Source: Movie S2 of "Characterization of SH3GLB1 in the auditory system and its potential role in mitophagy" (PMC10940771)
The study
The authors map the protein Sh3glb1 (endophilin B1, linked to mitophagy, autophagy and apoptosis) in the mouse inner ear. They also inject antisense morpholinos against sh3glb1a into one-cell zebrafish embryos and examine hair cells, blood vessels, heart and circulation, and somites.

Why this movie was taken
It belongs to a set of three heartbeat movies: control (S1), E4I4-MO (S2, this one) and ATG-MO (S3). E4I4-MO is designed to disturb splicing at exon 4; ATG-MO is designed to block translation. This is a single bright-field view of one live embryo, labelled "sh3glb1a-E4I4-MO" in blue. No fluorescent marker is visible; the dark and pale tones are transmitted light and natural pigment. The exact age and fish line are not stated for the movie; the related still images are of Tg(fli1a:EGFP)y1 embryos at 2 days post fertilization. No clock or scale bar is seen in the frames supplied, and the frame interval is not given.

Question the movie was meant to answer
What do the heartbeat and the region around the heart look like in an embryo injected with this morpholino?

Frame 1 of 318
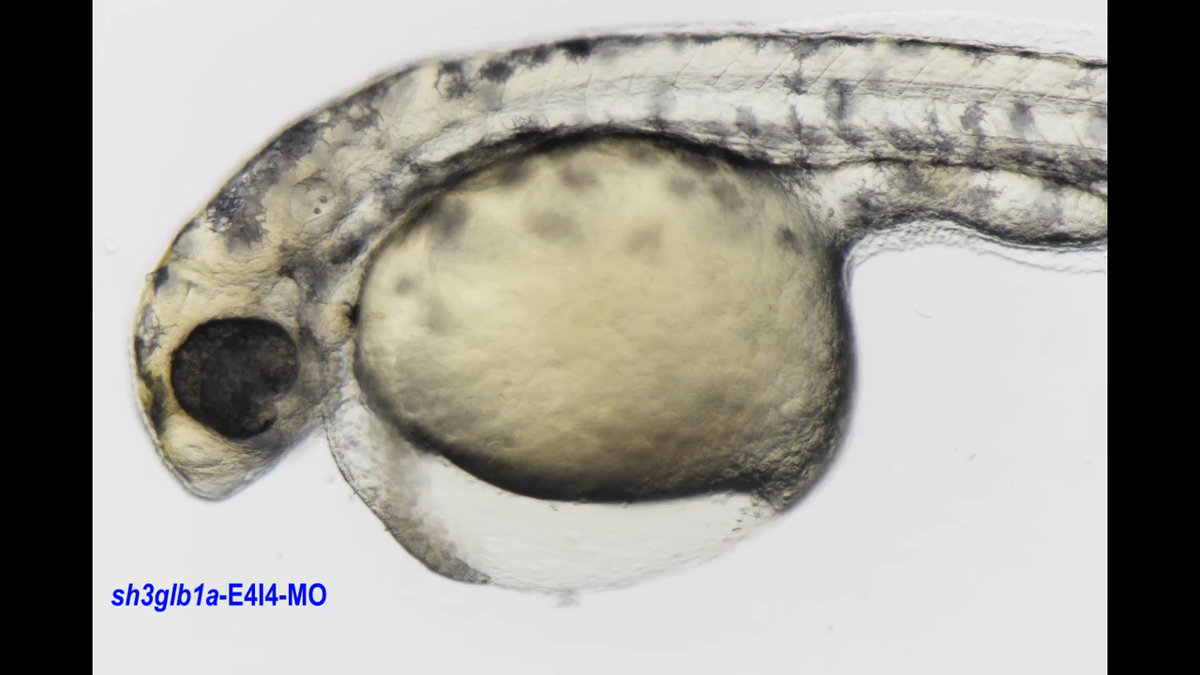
This is a live zebrafish embryo seen from the side, with a pigmented eye, an ear vesicle holding two otoliths, and melanophores over the head and trunk, all consistent with about two days of development. At that age the heart normally lies between head and yolk as a looped atrium and ventricle. Blood returning across the yolk enters the atrium, and the ventricle drives it toward the gill arches and aorta. The morpholino should disrupt splicing of sh3glb1a, whose product, endophilin B1, is linked to membrane remodelling, autophagy and mitophagy; the movie asks how the heart performs when that supply is reduced.

The embryo is already in fluid imbalance. A large clear space has opened beneath the yolk, bounded by a thin, stretched wall, which fits severe pericardial oedema, perhaps extending into the yolk sac. A grainy strip of tissue runs down the front of this space from behind the eye; it may include a stretched, poorly looped heart, but hatching-gland cells or body wall could look similar, and motion should help tell them apart. The trunk retains its notochord and segmented muscle, so the body plan is largely intact. Weak pumping could cause such swelling, as could leaky tissue barriers or morpholino toxicity, and one still frame cannot show whether the heart beats.

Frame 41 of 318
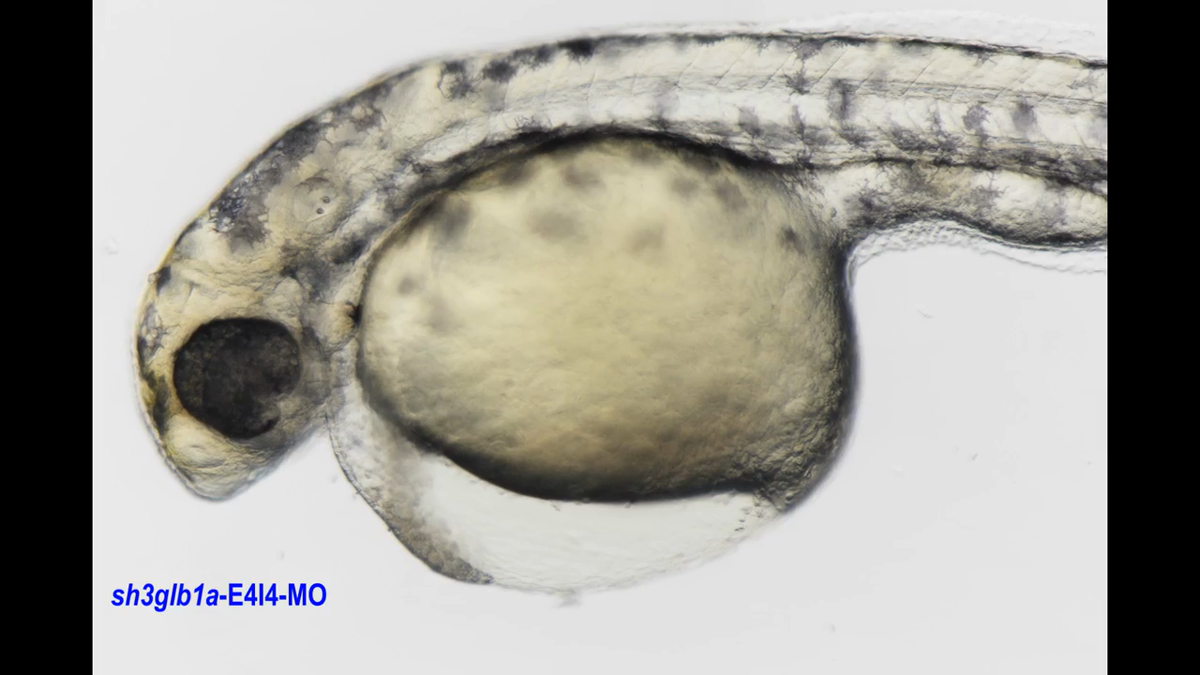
The heart is beating: once in this interval the tissue between head and yolk makes a clear, local pull and lets go. From about frame 14 to 19 the front wall behind the eye is drawn toward the yolk, the yolk's shadowed front margin moves toward the head, and the fluid gap between them narrows; by frame 20 all have sprung back. A second, shallower version is in progress at frame 41. This is where the heart normally lies, so a contracting heart tugging on its attachments, or drawing in the wall as its volume falls, is the likely cause. No single chamber can be outlined with confidence.

The excursion is small, about one to two per cent of the eye's width. The eye, ear, trunk and loose particles in the medium also shift tailward together by an equal amount, which is drift of the whole view and not biology. The grainy strip lower on the wall keeps its shape, so it is not the contracting tissue. The clear space holds its size, as expected of fluid accumulated before filming.

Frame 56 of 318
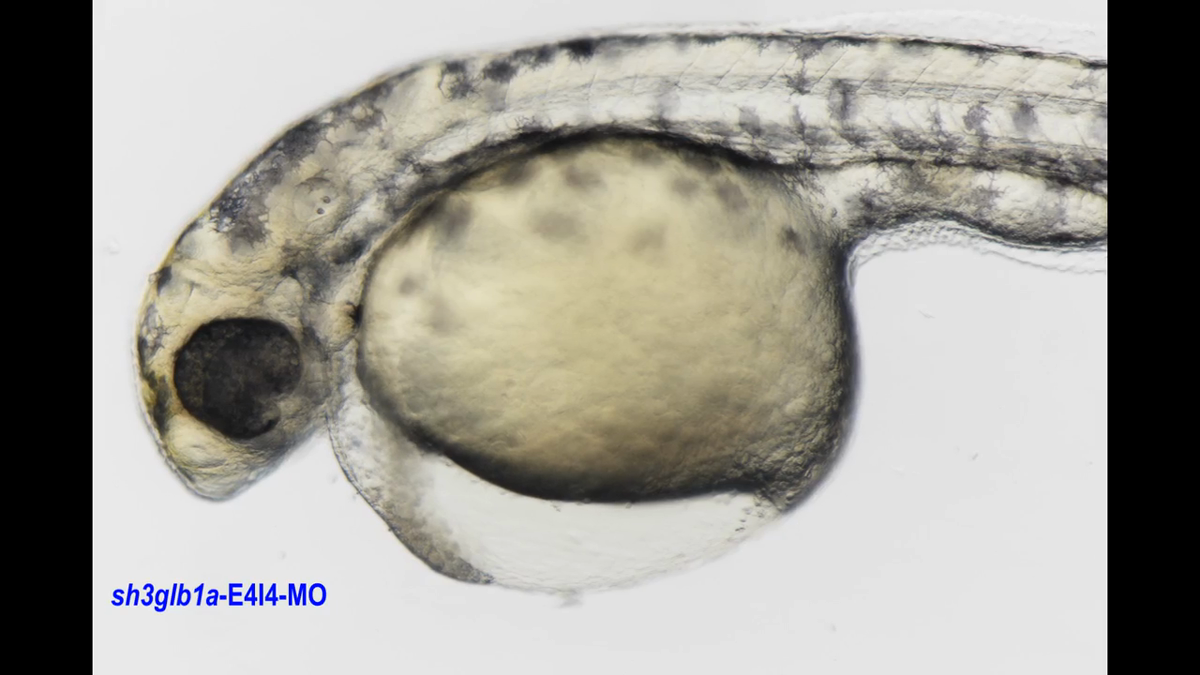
The heart finishes its shallow contraction and rests. By frame 45 the gap between the front wall and the yolk has reopened, and it stays open to frame 56, with the wall behind the eye back at its outer position. A thin arched border crosses the gap from the head toward the yolk in this relaxed state; it is probably the wall of the heart or of the lining around it, but no marker identifies it. The dark spot nearby, probably a melanophore, stays in place.

In other work, zebrafish hearts are reported to beat at roughly 140 to 180 per minute (PMC7554775), so these views catch only a few moments of a cycle. The grainy strip again keeps its shape and takes no part in the movement. A beating heart does not prove effective circulation, and zebrafish embryos this young can develop on oxygen that diffuses in passively (PMC7969590), so the intact head and trunk do not settle that question.

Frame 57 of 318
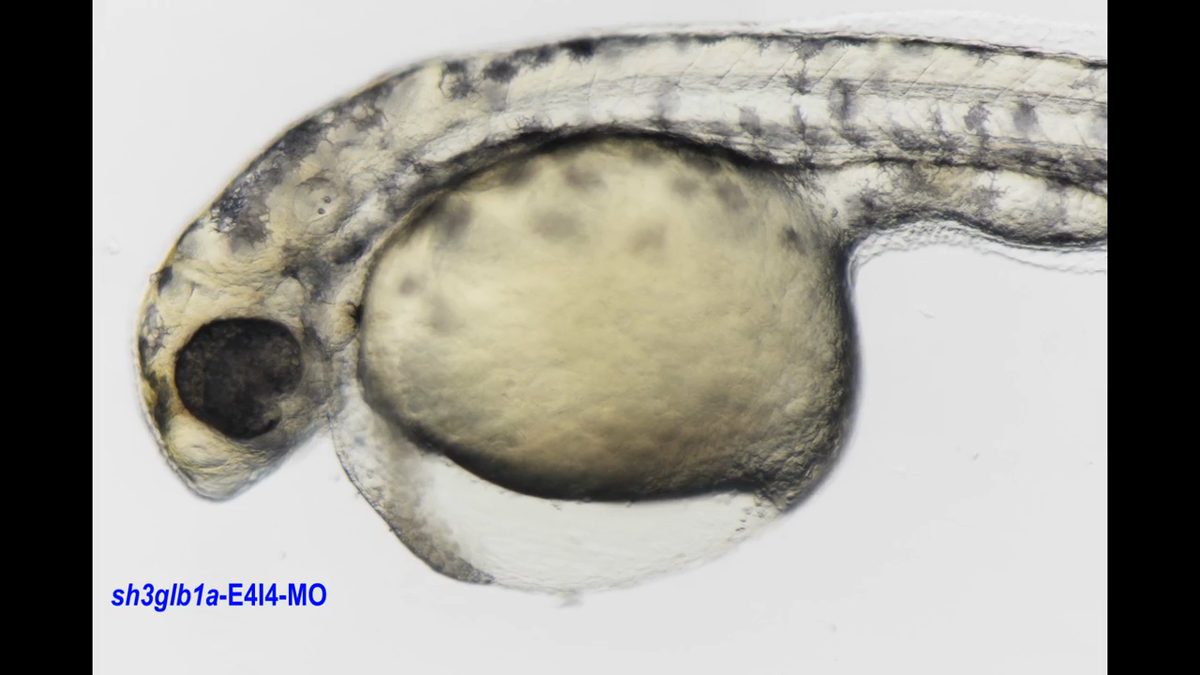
The heart contracts between these two neighbouring frames. The front wall behind the eye jumps toward the yolk by roughly one to two per cent of the eye's width, the yolk's shadowed front margin shifts toward the head, and the gap between them narrows and darkens. The thin arched border that crossed the gap has gone from its resting place. The eye, ear vesicle, trunk and grainy strip keep their positions relative to one another, so this is a local event and not a twitch of the body.

The recording holds each camera view for about six frames, so this single step joins two separate moments of the cardiac cycle; it does not show how fast the muscle shortened. Opposite movement of the wall and the yolk toward the same point is what a shortening heart tethered between them would produce. It shows that the heart muscle can contract, but says nothing yet about how much blood each contraction moves, because no blood-coloured chamber is visible.

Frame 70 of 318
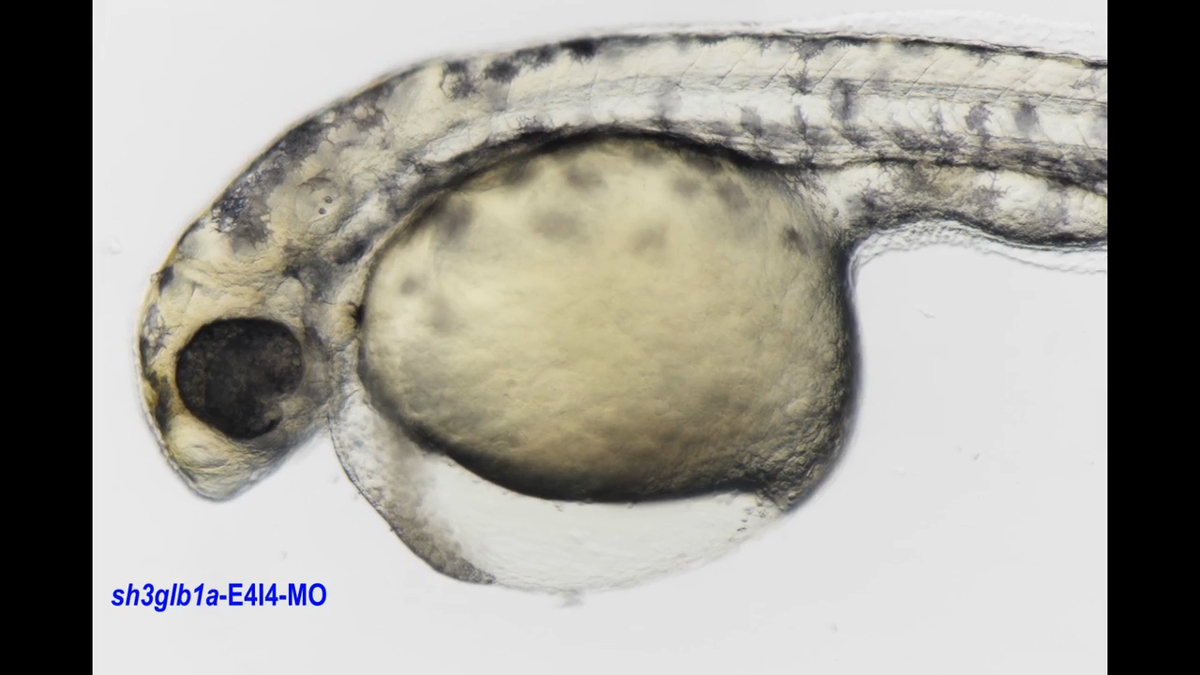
The heart relaxes and refills its resting shape. The contraction present at frame 57 is held until frame 62 and released at frame 63: the front wall springs away from the yolk, the yolk's front margin settles back, and the gap between them widens and clears. By frame 70 the thin arched border spans the gap again, sharper than just after the release. That gradual return suggests a chamber or its lining regaining its outline between beats, although the change of shape could also be the tissue swinging back passively.

No chamber interior can be outlined and no blood-coloured pool is seen in it, so filling with blood is not shown. The grainy strip and the dark spot barely move during the release, and the swollen cavity keeps its size. The oedema therefore coexists with a heart that contracts and relaxes, and arrest can be set aside; how much the heart pumps remains unknown.

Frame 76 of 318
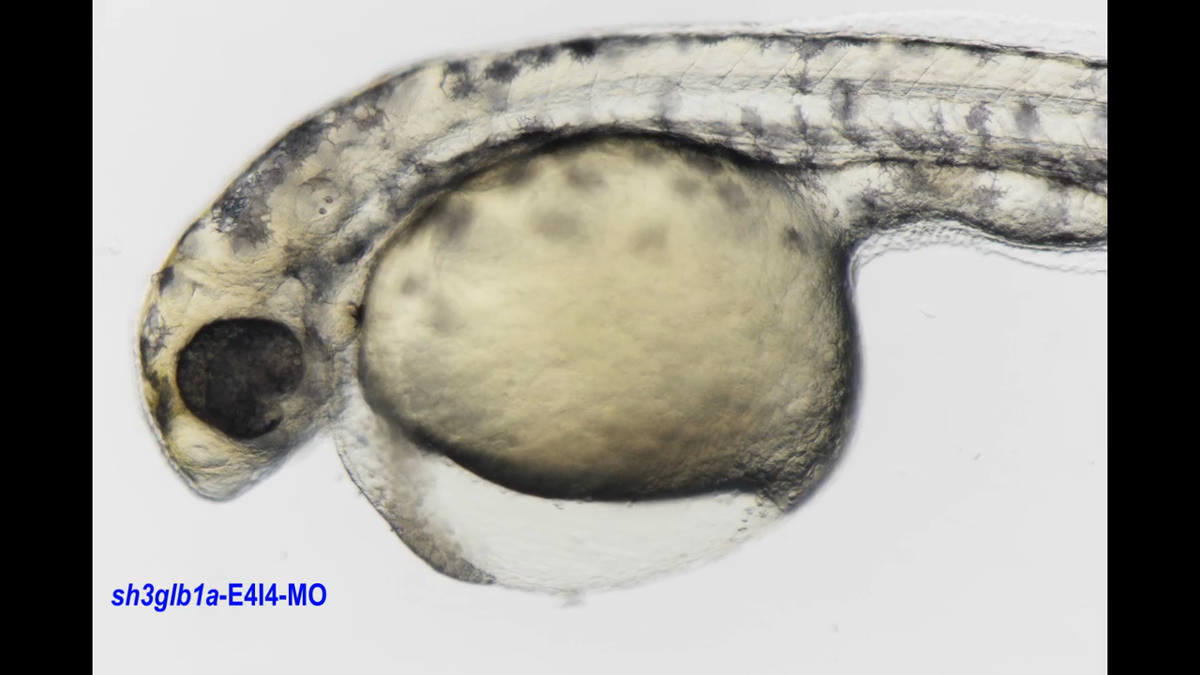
The heart contracts again at frame 76, nineteen frames after the previous contraction began. The front wall behind the eye draws toward the yolk further than last time, by one to four per cent of the eye's width depending on the level, while the yolk's shadowed front margin moves the opposite way, toward the head. The gap between them narrows, the arched border vanishes from it, and the underside of the yolk lifts by a trace. The eye, ear vesicle and trunk show no local movement of this size, so a whole-body twitch does not explain it.

Two bounding tissues converging on the heart's place fit a contracting organ tethered to both, and a repeat of the same movement makes a brief twitch of head muscle unlikely. The grainy strip's lower part is not displaced, so it is probably part of the wall and not the heart. The larger excursion need not mean a stronger beat, since the widely spaced camera views may simply have caught this contraction closer to its peak.

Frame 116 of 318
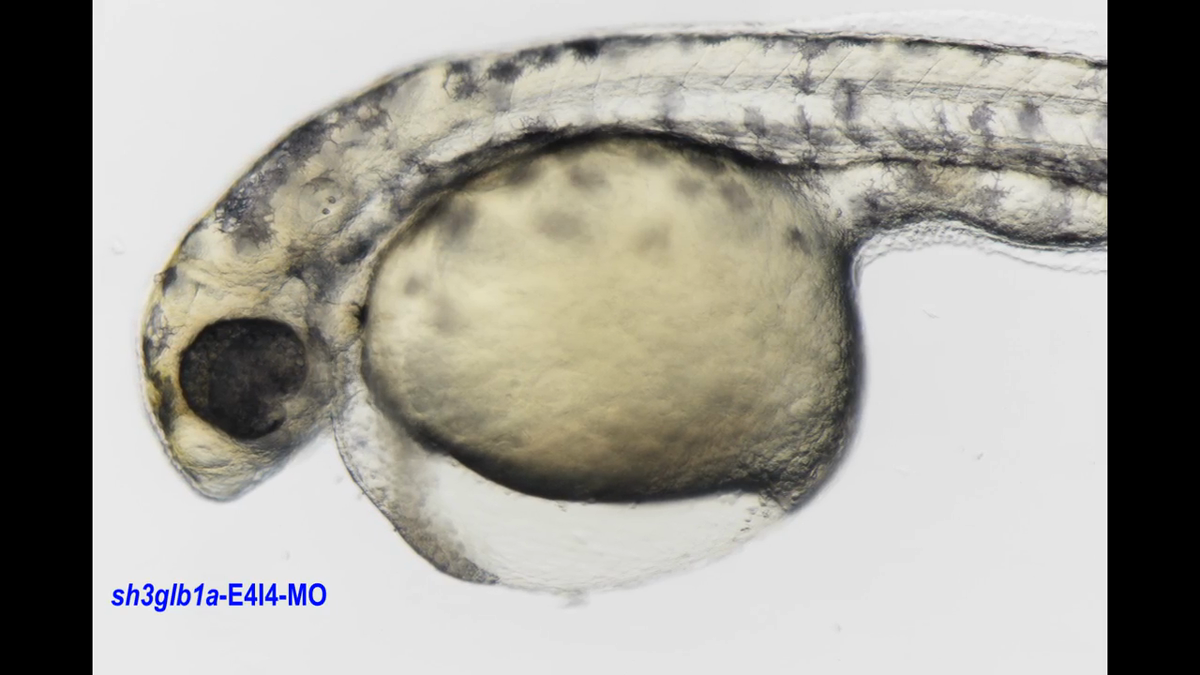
The heart completes another full cycle and is relaxed again at frame 116. The pull seen at frame 76 lets go at frame 82; the wall and the yolk margin converge once more from about frame 94 to 100 and then part. In the relaxed views on either side, the arched border sharpens across the gap and is lost in the contracted view, so the same sequence of shapes recurs in order. That recurrence is the mark of a heartbeat, and slow rolling of the head would not produce it.

The eye, ear vesicle, yolk and trunk all shift tailward by the same amount over these frames, as do loose particles in the medium, so this is drift of the view. The dark spot between eye and yolk hardly moves and is a poor guide to the beat. No blood-coloured chamber is visible, so the contractions may move little blood. The grainy strip keeps its shape, and the swollen cavity keeps its size.

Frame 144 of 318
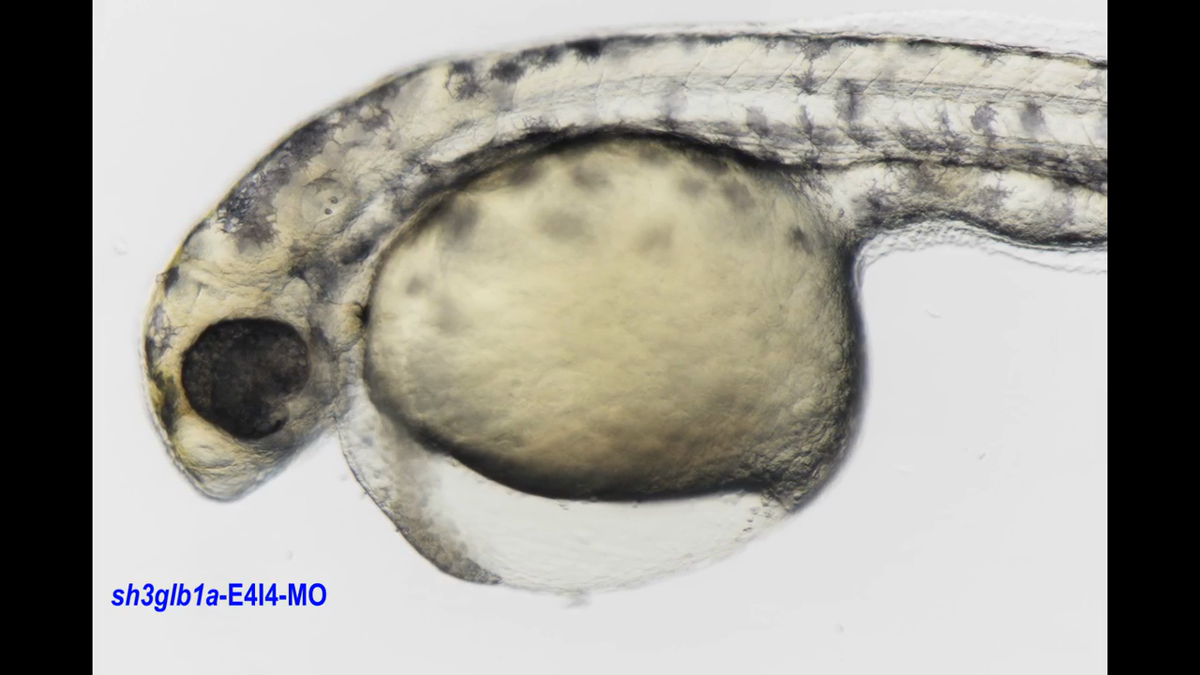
The heart beats twice more and is contracted at frame 144. A shallow pull from about frame 119 to 124 is followed by a deeper one from frame 139, in which the wall behind the eye draws toward the yolk while the yolk's front margin moves toward the head. Between them the gap reopens and the arched border returns. The two begin twenty frames apart, close to the spacing of earlier neighbouring beats, so the rhythm is broadly regular.

The unequal depth may be only a matter of timing: each camera view is held for about six frames, so there are only three or four views per beat and some contractions are caught off their peak. It is therefore not good evidence for alternating strong and weak beats. The head is not rocking on the trunk, since eye, ear vesicle and trunk drift together. No blood-coloured chamber can be seen and the oedema is unchanged, so contraction is shown but effective output is not.

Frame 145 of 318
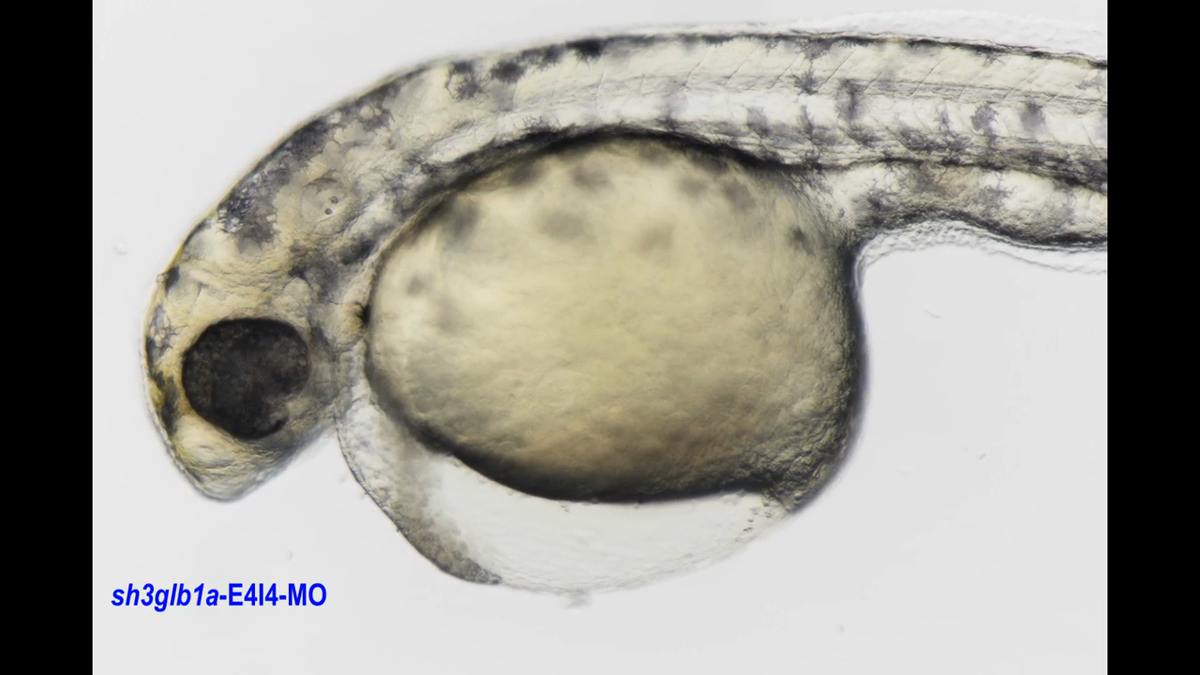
The heart relaxes across this single frame step. The wall behind the eye springs away from the yolk, the yolk's shadowed front margin falls back, and the gap between them widens and brightens, with the thin arched border beginning to show in it. The eye, ear vesicle and trunk do not take part, so the movement belongs to the heart and the tissues attached to it.

The change looks abrupt because neighbouring frames here come from two successive camera views, so the true speed of relaxation cannot be read from it. The recoil nevertheless shows that the earlier inward position was a temporary pull and not a lasting deformation or a slow roll. The dark spot nearby keeps its place. The grainy strip and the swollen cavity are also unchanged, as expected of wall tissue and of fluid that builds up over hours.

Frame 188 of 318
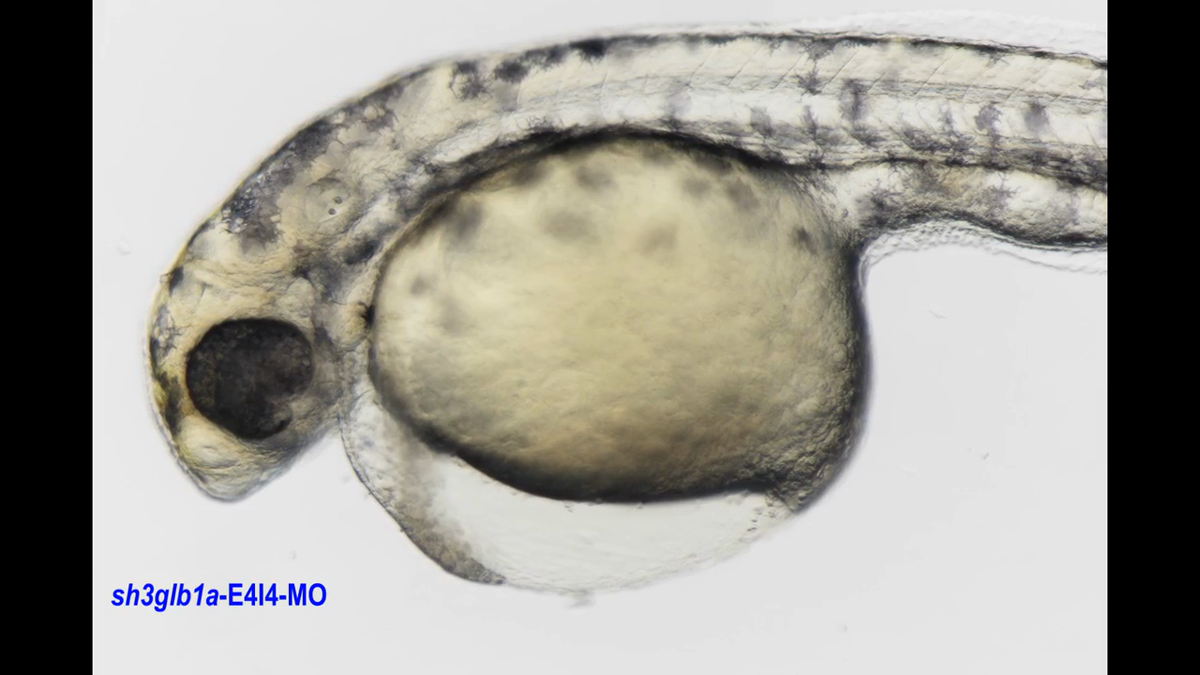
The heart beats twice more and is relaxed at frame 188. The front wall and the yolk margin converge from about frame 157 to 163 and again from frame 176 to 181, each time springing back afterwards. The onsets are nineteen frames apart, as between several earlier beats, so the rhythm continues without a long pause. The arched border across the gap reappears between the pulls, in the same place relative to head and yolk.

The steady tailward shift of eye, ear, yolk, trunk and loose particles is equal throughout, so it is drift of the view and carries no physiological meaning. The dark spot between eye and yolk stays in place, and its small changes of outline are much weaker than the movement of the wall and gap below it. No chamber shows the colour of pooled blood and no stream can be followed, so cardiac output remains undetermined. The oedema does not grow or shrink over these few beats.

